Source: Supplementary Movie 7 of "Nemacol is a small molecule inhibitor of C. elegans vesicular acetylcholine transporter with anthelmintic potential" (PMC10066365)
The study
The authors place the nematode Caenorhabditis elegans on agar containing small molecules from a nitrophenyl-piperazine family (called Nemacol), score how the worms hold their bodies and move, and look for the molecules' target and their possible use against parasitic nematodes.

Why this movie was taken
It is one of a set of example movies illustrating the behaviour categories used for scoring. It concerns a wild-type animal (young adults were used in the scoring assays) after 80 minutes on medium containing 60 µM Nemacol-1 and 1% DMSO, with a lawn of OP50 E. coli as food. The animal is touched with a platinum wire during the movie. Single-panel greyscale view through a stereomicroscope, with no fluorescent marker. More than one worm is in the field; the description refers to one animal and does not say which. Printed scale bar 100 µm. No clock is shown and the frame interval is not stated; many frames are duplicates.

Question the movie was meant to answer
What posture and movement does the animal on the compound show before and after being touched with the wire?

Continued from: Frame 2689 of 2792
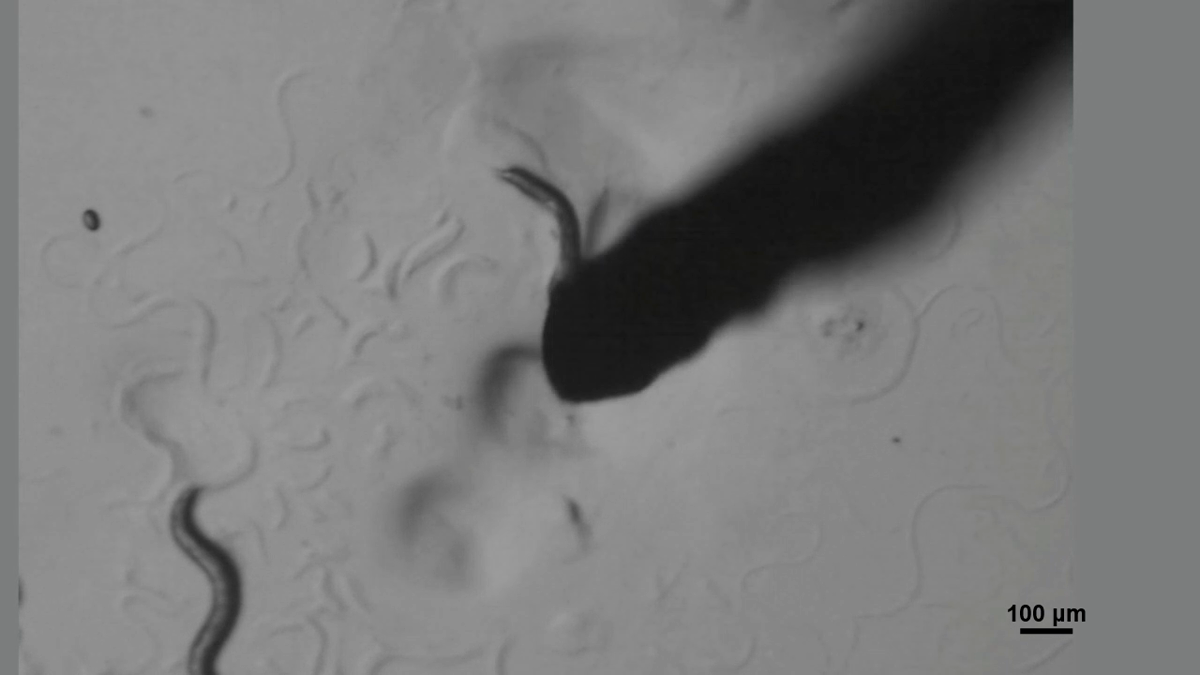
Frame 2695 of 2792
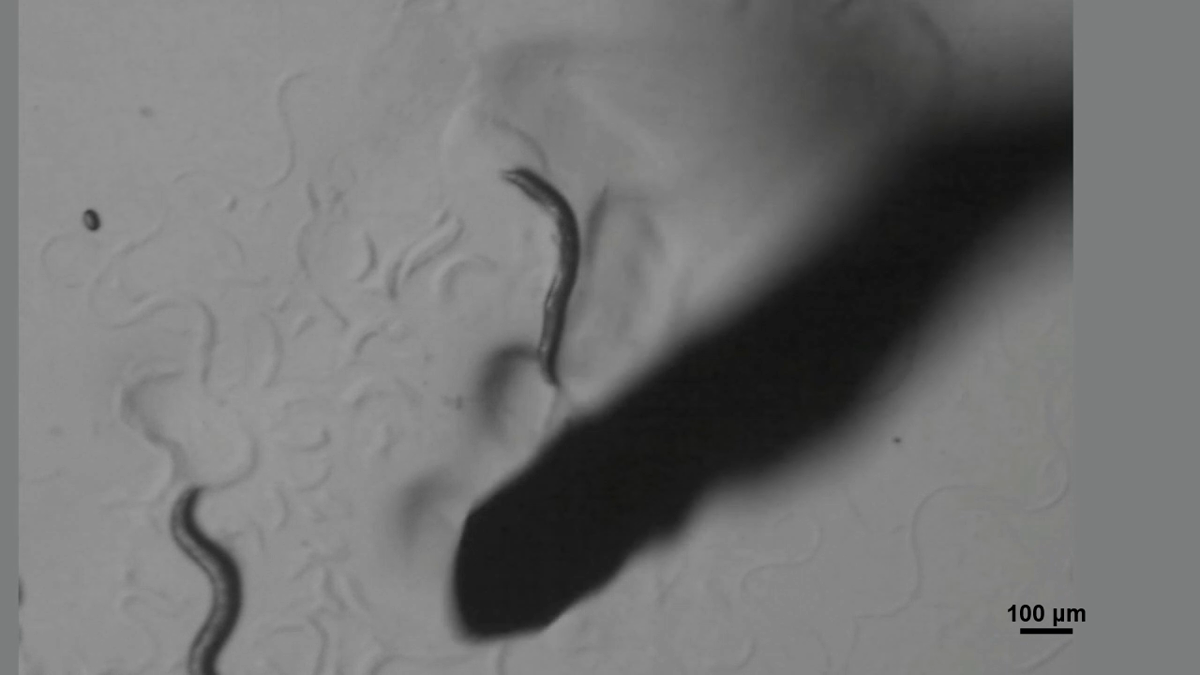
The central worm stays passive as the wire strokes past it once more. Its manipulated half, hidden until now, lies in a shallow curve with the tip trailing toward the wire. The opposite half keeps its bend and shifts by no more than about 10 µm. The wire has been swept along roughly in that direction, so it probably laid the body out. No head withdrawal, coil or travelling bend follows, although so few frames would miss a delayed response.

With both ends visible, the body measures about 475 µm along its curve, slightly longer than before touch and roughly a fifth slimmer. The wire has therefore not made it contract; it has loosened it, stretched it or cost it fluid. The body was stout before touch, so some sustained contraction then remains possible, but even now it is much shorter than the crawler, so it is probably also a smaller animal.

The outer worm holds its S-bends without detectable movement, continuing its pause; its earlier crawling shows that stillness alone is not paralysis.

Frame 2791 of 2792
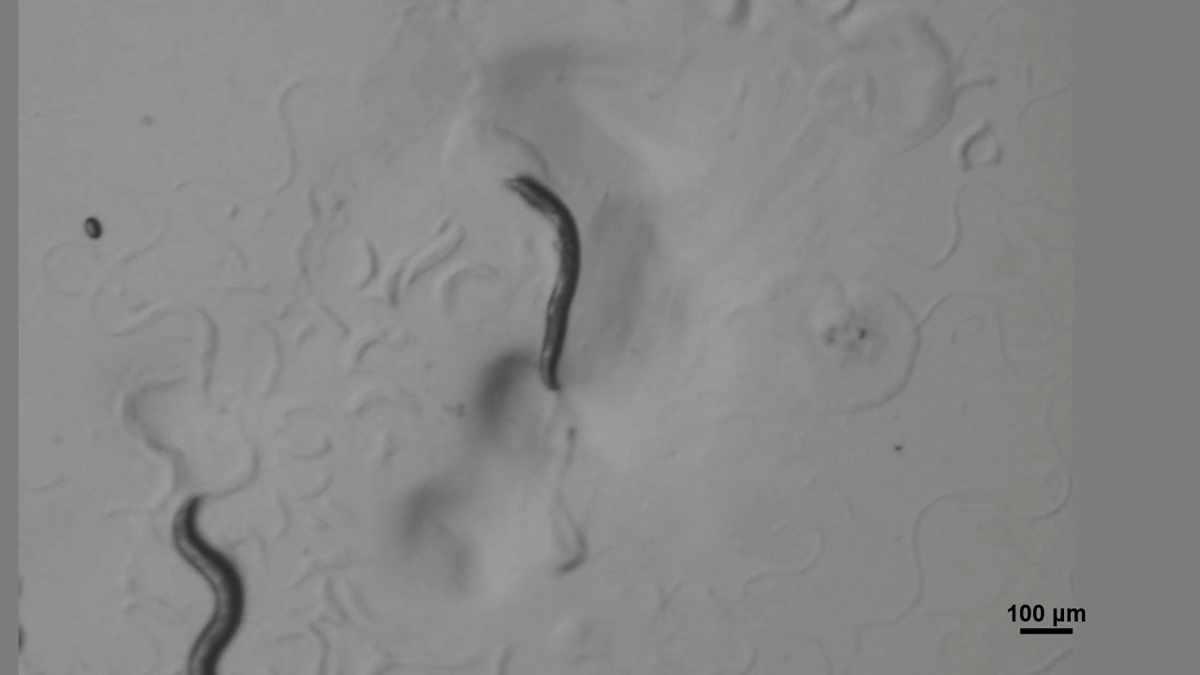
The central worm remains passive and makes no recovery after the last stroke. The wire comes back over the end that trailed toward it, then lifts away. That end, the opposite bend and the body length all stay as they were, apart from a drift of about 10-15 µm shared with the lawn. No delayed head withdrawal, travelling bend or escape appears once the view is clear. Weak motor output probably explains both the stillness before touch and the passive posing after it. Reduced acetylcholine release onto muscle could cause this if severe: in *unc-17* mutants, which load less acetylcholine into vesicles, partial loss gives strong coiling, while complete loss leaves immobile larvae that die (PMC8664489). However, muscle failure, general debilitation, injury by the wire or death would look the same without signs such as pharyngeal pumping, which cannot be resolved here.

The outer worm holds its S-bends, moving only with the lawn, so its pause continues through the wire's departure. Because it crawled both ways earlier on the same medium, this paralysis is not shared by every animal here; unequal age, uptake or exposure could explain the difference, but the movie cannot tell which.

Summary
In *C. elegans*, cholinergic motor neurons excite body-wall muscle on one side while GABAergic neurons relax the other; passing this alternation along the body produces crawling. Touch neurons act through command interneurons to trigger escape. Two worms on the same Nemacol-1 lawn gave opposite outputs. Times are frame numbers, as no clock is shown.

The central worm held one hooked, otherwise straight posture from frame 1 until the wire clearly reached it, between 1675 and 1813. Afterward its body bent where the wire pushed or dragged it and kept each new shape: a U around 2000, an S by 2521, and a shallow curve at 2791. No propagated wave or escape followed, and its shape stayed fixed whenever the wire was clear. This is paralysis, probably limp, although the wet lawn could also hold a body in the shape the wire leaves.

The outer worm, never visibly touched, crawled forward (frames 1-253 and 679-1213), backed up (by 355, 679, 1567 and 2167) and resumed crawling, so its alternating muscle drive and direction switching worked. It paused from about 2689 to the end.

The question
The movie answers clearly only for the central worm, which I take to be the intended animal because it alone is touched. Before touch it is immobile, nearly straight with one hooked end (frames 1, 679 and 1015). After repeated touch at both ends it neither crawls away nor recoils; its bends follow the wire (1813, 2167, 2521 and 2791). I would score it as paralysed before and after touch. In the study's solvent-control movie, by contrast, a worm on 1% DMSO crawls steadily, backs away after a head touch, turns and leaves. The wire hides some moments, so weak twitches cannot be excluded, and neither can death. One animal cannot show how often the compound does this. The outer worm crawls spontaneously, but its touch response is untested.

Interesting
1. Nearby animals differ sharply: one passive, another crawling both ways. Uneven uptake, age or health could explain this. The difference is clear; its cause is unknown. Record individual worms from first exposure, measure compound content, then wash them and watch for recovery. Muscle response to levamisole would help separate lost acetylcholine release from muscle failure.

2. The passive worm measures about 450 µm against roughly 670 µm for the crawler, yet was about as wide before touch. Under the wire it became slightly longer (about 475 µm) and roughly a fifth slimmer. It could be a smaller animal that also held some muscle tone, later lost; stretching or fluid loss from the wire would look similar. The size difference is fairly certain, its cause is not. Stage animals by vulva and gonad, and measure length and width before exposure, during it and after a gentle touch.

3. Another worm, glimpsed shortly before frame 1171, has part of its body tightly curled. In *unc-17* mutants, partial loss of acetylcholine loading gives coiling and complete loss gives immobile larvae (PMC8664489), so coiling could be a milder state than paralysis; a normal deep turn is equally possible. Confidence is low. Compare coil duration across doses and times with solvent controls and *unc-17* mutants.

